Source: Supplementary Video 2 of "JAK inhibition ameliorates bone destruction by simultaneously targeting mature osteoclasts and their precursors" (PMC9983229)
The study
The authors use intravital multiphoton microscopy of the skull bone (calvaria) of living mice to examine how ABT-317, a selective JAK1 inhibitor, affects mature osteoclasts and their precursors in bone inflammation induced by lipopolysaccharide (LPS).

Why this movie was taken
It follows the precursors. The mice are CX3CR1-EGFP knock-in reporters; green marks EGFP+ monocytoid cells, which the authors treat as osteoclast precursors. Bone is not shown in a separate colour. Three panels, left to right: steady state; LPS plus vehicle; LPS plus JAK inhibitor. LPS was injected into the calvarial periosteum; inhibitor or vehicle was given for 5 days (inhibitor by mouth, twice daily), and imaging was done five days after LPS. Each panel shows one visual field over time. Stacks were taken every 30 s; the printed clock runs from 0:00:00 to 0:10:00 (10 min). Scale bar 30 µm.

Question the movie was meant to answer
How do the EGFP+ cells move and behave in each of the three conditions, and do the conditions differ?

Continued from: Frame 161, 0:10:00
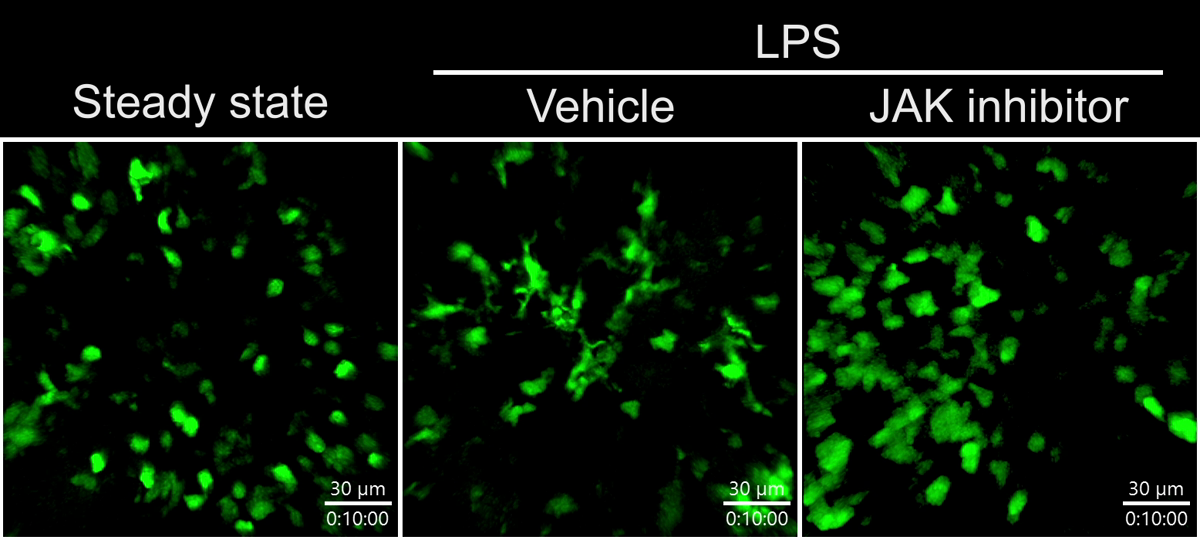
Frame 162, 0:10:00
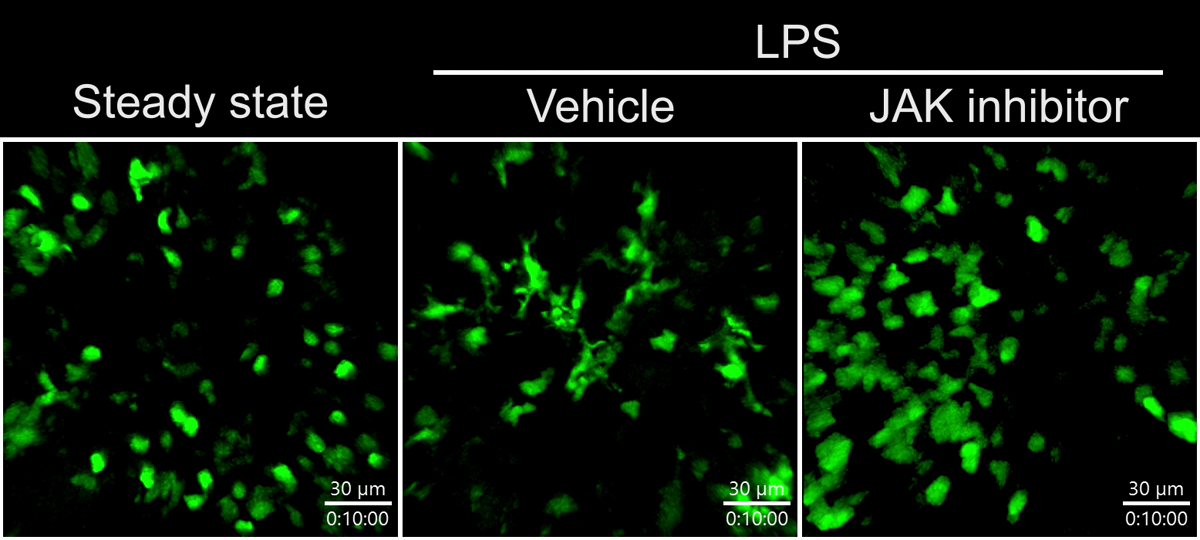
The EGFP+ cells show no change in any condition, because the clock still reads 0:10:00 and this is the same moment shown again. The stillness is therefore not evidence that the cells paused. The four-cornered inhibitor-treated body, the fine arms of the vehicle-treated cells and the compact steady-state cells are all exactly as they were.

The merged outlines under inhibitor stay unresolved: cells pressed together, cells stacked in depth and newly fused cells would look alike here, and only watching whether they part again would separate these. The contrast in style between fields also has two possible sources. JAK1 blockade may have changed how these cells behave, or the fields may hold different mixes of resident macrophages and mobile monocytes, which EGFP alone cannot separate. The vehicle field supports the second possibility in part, since its few compact cells relocate while its branched ones stay. The movie also does not show whether any of these cells goes on to become an osteoclast.

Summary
CX3CR1-expressing monocytes and macrophages, some able to become osteoclasts, move by actin-driven protrusion, adhesion and myosin-driven retraction. After LPS, cytokines signalling through JAK1 can alter their recruitment and behaviour over days; ABT-317 blocks IL-6-driven STAT3 activation in cells (PMC7746546). The shape changes seen within 30 s probably reflect cytoskeletal turnover.

At steady state, mostly compact cells reshape, enter and leave the imaged depth, and some crawl. One travels about 12 µm by 3:00, pauses, returns close to its start by 7:00 and sets off again by 10:00. With vehicle, branched cells keep much the same layout while extending and withdrawing arms; one contact lasts from about 4:30 to 6:00 and has parted by 6:30. A few compact cells there shift 5–9 µm. With inhibitor, plump, crowded cells stretch by 3:00, many recoil by 4:00, and neighbours are exchanged. One dim cell crawls about 12 µm by 2:30; others relocate 8–9 µm between 5:00 and 6:00 and by 8:00. Several outlines merge late. Overlap is likely; fusion is neither shown nor excluded.

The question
The movie answers this partly. All three fields contain active cells, but the layout lasts best with vehicle. The first and last images correlate at 0.72 with vehicle, 0.54 with inhibitor and 0.41 at rest, and a second vehicle field from the same study gives 0.68. Automated tracks agree: mean squared displacement over 5 min is about 7 µm² with vehicle, 15 with inhibitor and 17 at rest, although the inhibitor tracks can swap cells in the crowd. JAK1 blockade therefore does not visibly immobilize these cells, and their motility resembles rest more than vehicle. One inhibitor field, differing density and different cell mixes prevent crediting the drug; in the quarter of the vehicle field richest in compact cells the correlation is only 0.49. Greater movement need not mean more resorption: in earlier intravital work, CTLA4-Ig mobilized precursors and ended their firm attachment to bone (PMC6443987). Bone is unlabelled here, so attachment or migration toward it cannot be judged.

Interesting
Branched, anchored cells and compact, mobile cells share the vehicle field throughout. They could be resident macrophages and newly arrived monocytes, or states of one lineage. I am confident of the shapes and the difference in movement, not the identities. Ly6C and F4/80 labelling, fate mapping and longer tracking would test this.

One steady-state cell goes out, back and out again along nearly the same path. It may be patrolling a vessel wall or a stromal strand, or be confined by its neighbours. The path is clear, the cause is not, and it is one cell. Intravascular dextran and a stromal label, with longer imaging, would help.

With inhibitor, cells form a ring around a mostly unlabelled space, near-complete by 7:00–8:00 and less distinct by 10:00. A cell that crawls along it meets the cell ahead, and by 10:00 one four-cornered body covers about 120 µm², slightly more than both covered at 8:30. Stacking, tight contact and fusion all fit; confidence is low. Full depth stacks, two-colour mosaic labelling and longer imaging would separate them, and comparison with randomized cell positions would test whether the ring is chance crowding.

